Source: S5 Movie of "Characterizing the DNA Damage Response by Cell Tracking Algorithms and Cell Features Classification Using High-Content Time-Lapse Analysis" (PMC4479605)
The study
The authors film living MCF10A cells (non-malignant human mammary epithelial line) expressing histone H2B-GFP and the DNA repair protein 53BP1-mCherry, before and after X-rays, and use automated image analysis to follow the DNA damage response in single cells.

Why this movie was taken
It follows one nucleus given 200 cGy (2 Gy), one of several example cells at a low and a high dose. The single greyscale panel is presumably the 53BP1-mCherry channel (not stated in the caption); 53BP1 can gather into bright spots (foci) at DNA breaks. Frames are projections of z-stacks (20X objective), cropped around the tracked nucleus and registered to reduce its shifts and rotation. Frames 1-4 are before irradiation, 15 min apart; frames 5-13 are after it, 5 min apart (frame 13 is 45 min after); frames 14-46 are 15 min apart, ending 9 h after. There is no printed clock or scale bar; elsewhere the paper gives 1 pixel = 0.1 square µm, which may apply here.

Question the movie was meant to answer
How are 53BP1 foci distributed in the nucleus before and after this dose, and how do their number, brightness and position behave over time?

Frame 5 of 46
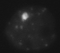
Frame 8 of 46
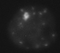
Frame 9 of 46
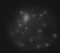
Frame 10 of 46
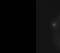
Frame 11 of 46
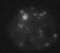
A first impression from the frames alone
A pre-existing 53BP1 body shrinks as radiation foci load, as if both draw on one limited pool. Seen: the body is bright and roughly steady in frames 1-4, already dimmer in frame 5, and keeps falling as 15-20 foci appear and brighten. The notes put its loss at about half by 35 min and two-thirds by 2 h, with total nuclear signal within about 15% and the diffuse pool not falling. Known: 53BP1 exchanges rapidly at foci. Inference: new breaks may outcompete the old compartment for 53BP1 or for a limiting upstream factor such as RNF168, so old damage would lose protection when new damage arrives. Against simple competition, the body does not refill as foci disappear. That favours loss of its own binding marks, or radiation-triggered dissolution. Depth and tilt contribute to single steps, but the fall was under way before the hazy period from frame 19.

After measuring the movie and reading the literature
Old repair body shrinks as radiation spots form
In one X-rayed nucleus a large existing cluster of the repair protein 53BP1 lost over half its signal within about 35 minutes as new repair spots formed, but one of two lightly irradiated cells lost about as much with few new spots, so a tug-of-war over limited protein is not shown.

The needed tests cannot be run here: no sham movie, no 3D data, no cell-cycle or RNF168 readout. The one available comparison, low dose, split 1 of 2.

What is seen, in one body of one nucleus (S5): a bright 53BP1 body is nearly steady for four frames (0.90-1.04), reads 0.74 in the first frame after 2 Gy, 0.46 at 35 min and 0.30 at 2 h. Its area and width shrink while surrounding foci stay compact, so this is more than blur. Other foci rise from 2 to 11-15. Frame 7 is hazy, frame 10 off target, and the drop to 0.16-0.20 at frame 19 is partly depth.

The shared-pool reading is not supported. Competition for free 53BP1 predicts a falling diffuse pool; it is 14 before, 14-17 during loading and 14-15 afterwards. The paper reports more nuclear 53BP1 after 2 Gy. In the 10 cGy cell S1, with about 3-4 new foci by eye, the old body reaches 0.49 by frame 11, having slipped before the dose. In S2, also 10 cGy, the body holds through frame 13 while a second focus grows. In S8, 1 of 4 tracked bodies faded about tenfold before the 4 Gy dose.

Several measurements go against ordinary turnover. S1 recovers to 0.74 and ends near 0.4, whereas S5 goes to 0.10-0.20. All 3 high-dose nuclei with bodies lose at least one around the dose, although S4 and S8 are confounded. The bottom body in S8 was rising and then fell to about 800, staying low when sharpness returned. Others go against a general radiation effect: 1 of 3 tracked S4 spots persists, and a dim S6 cluster grows. S5 shows small rebounds, 0.27 at frame 25 and 0.19 at the end as foci fade, and S1 shows an inverse relation with a nearby focus (Spearman -0.76, chosen after the fact). These keep an upstream-factor idea open at about 0.1.

My reading is loss without competition, by turnover or radiation-triggered dissolution, which these data cannot separate. Rapid 53BP1 exchange and S-phase dissolution of bodies make either possible.

The source paper partly has it: Fig 8B says large foci are present before irradiation and 'recovered' after repair; it does not time the loss, and Fig 8G's projection of this cell hides it. What is left as new is a timed loss in one body. My searches found no report following an old body as new foci load, but covered only open papers.

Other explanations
1. Radiation-triggered dissolution, independent of pool size: 0.30 (within the best explanation). For: timing in S5; 2 of 3 spots in S4 (F 1967 and 2234 in frame 1) are about 300 by frame 4, when small foci appear; the S8 bottom body. Against: S2 body steady through frame 13 (1975 to 2071); S1 slipping before the dose; S4 third spot kept; S4 left body already dropped to 676 in frame 2 and returned to 1366 in frame 3, so the projection can miss a body; S8 softening starts before the dose (sharpness about 10-11 to 5 over frames 22-28).
2. Competition for a limiting upstream factor such as RNF168: 0.10. For: S1 body and one nearby focus move inversely in frames 4-24 (Spearman -0.76; window chosen after the fact, autocorrelated, one cell), with partial recovery to 0.74; small late rebound in S5. Against: similar early loss at one twentieth of the dose; S2 body keeps its signal while a second focus nearby grows from about 900 to 3500; no RNF168 readout.
3. Competition for 53BP1 itself: 0.05. Against: no diffuse depletion in S5; the S1 focus holds about 1-1.5% of nuclear signal.
4. Depth, tilt or focus for the whole S5 fall: 0.10. For: frames 7, 9, 19-22. Against: frames 11-18, neighbours sharp while the body is smaller.
5. Fragmentation, bleaching, rescaling or other: 0.10. Most new foci appear at separate sites; nuclear and background levels are steady.

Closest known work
Nearest: PMC4479605 (source, opened). Same: large bodies present before irradiation and 'recovered' after repair. Differs: no time course of a body and no competition claim. Left as new: only the timed loss of one body in S5.
PMC5751214 (opened, passages), review. Same: 53BP1 nuclear bodies disappear, mostly in early S phase, by an unresolved route; TRIP12 and UBR5 limit RNF168 there. Differs: no loss triggered by new radiation breaks in the passages read.
PMC4206297 (opened, passages). Irradiation degrades 53BP1 except at damage sites, from about 15 min (fixed cells and blots, 10 Gy for the blot). Differs: diffuse 53BP1 falls there, not here; no old body followed in the passages read.
PMC12461648 (opened, passages). FRAP half-lives of about 10-29 s. Differs: no competition test in the passages read.
PMC6251881 (opened, passages). Live large-focus counts after X-rays; fate of single old bodies not given in the passages read.
PMC5855741, PMC7555951 and PMC11997057: search summaries only; no old-body result in the summaries.

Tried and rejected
Defocus as sole cause in frames 5-18: rejected by Gaussian fits, two apertures and neighbour widths; accepted as a contributor at frames 7, 9, 19-22. Saturation, bleaching, rescaling: rejected. Exact mass balance: not possible in a maximum projection. S8 as a clean replicate: rejected, bodies falling and image softening before foci appear at frame 29; its fixed windows may miss moved bodies from frame 32. S4 as a clean replicate: rejected for shape change and z dropout; 44 frames instead of 46 and foci by frame 4, so its captioned clock is probably shifted. S3 (folder present although a check reported the limit) and S6: no large sharp pre-existing body. S2 beyond frame 13: whole frames dim at 16-18 and tracking jumps between foci, so not used. S1 and S5 apertures differ (4 and 5 px), so their match is approximate.

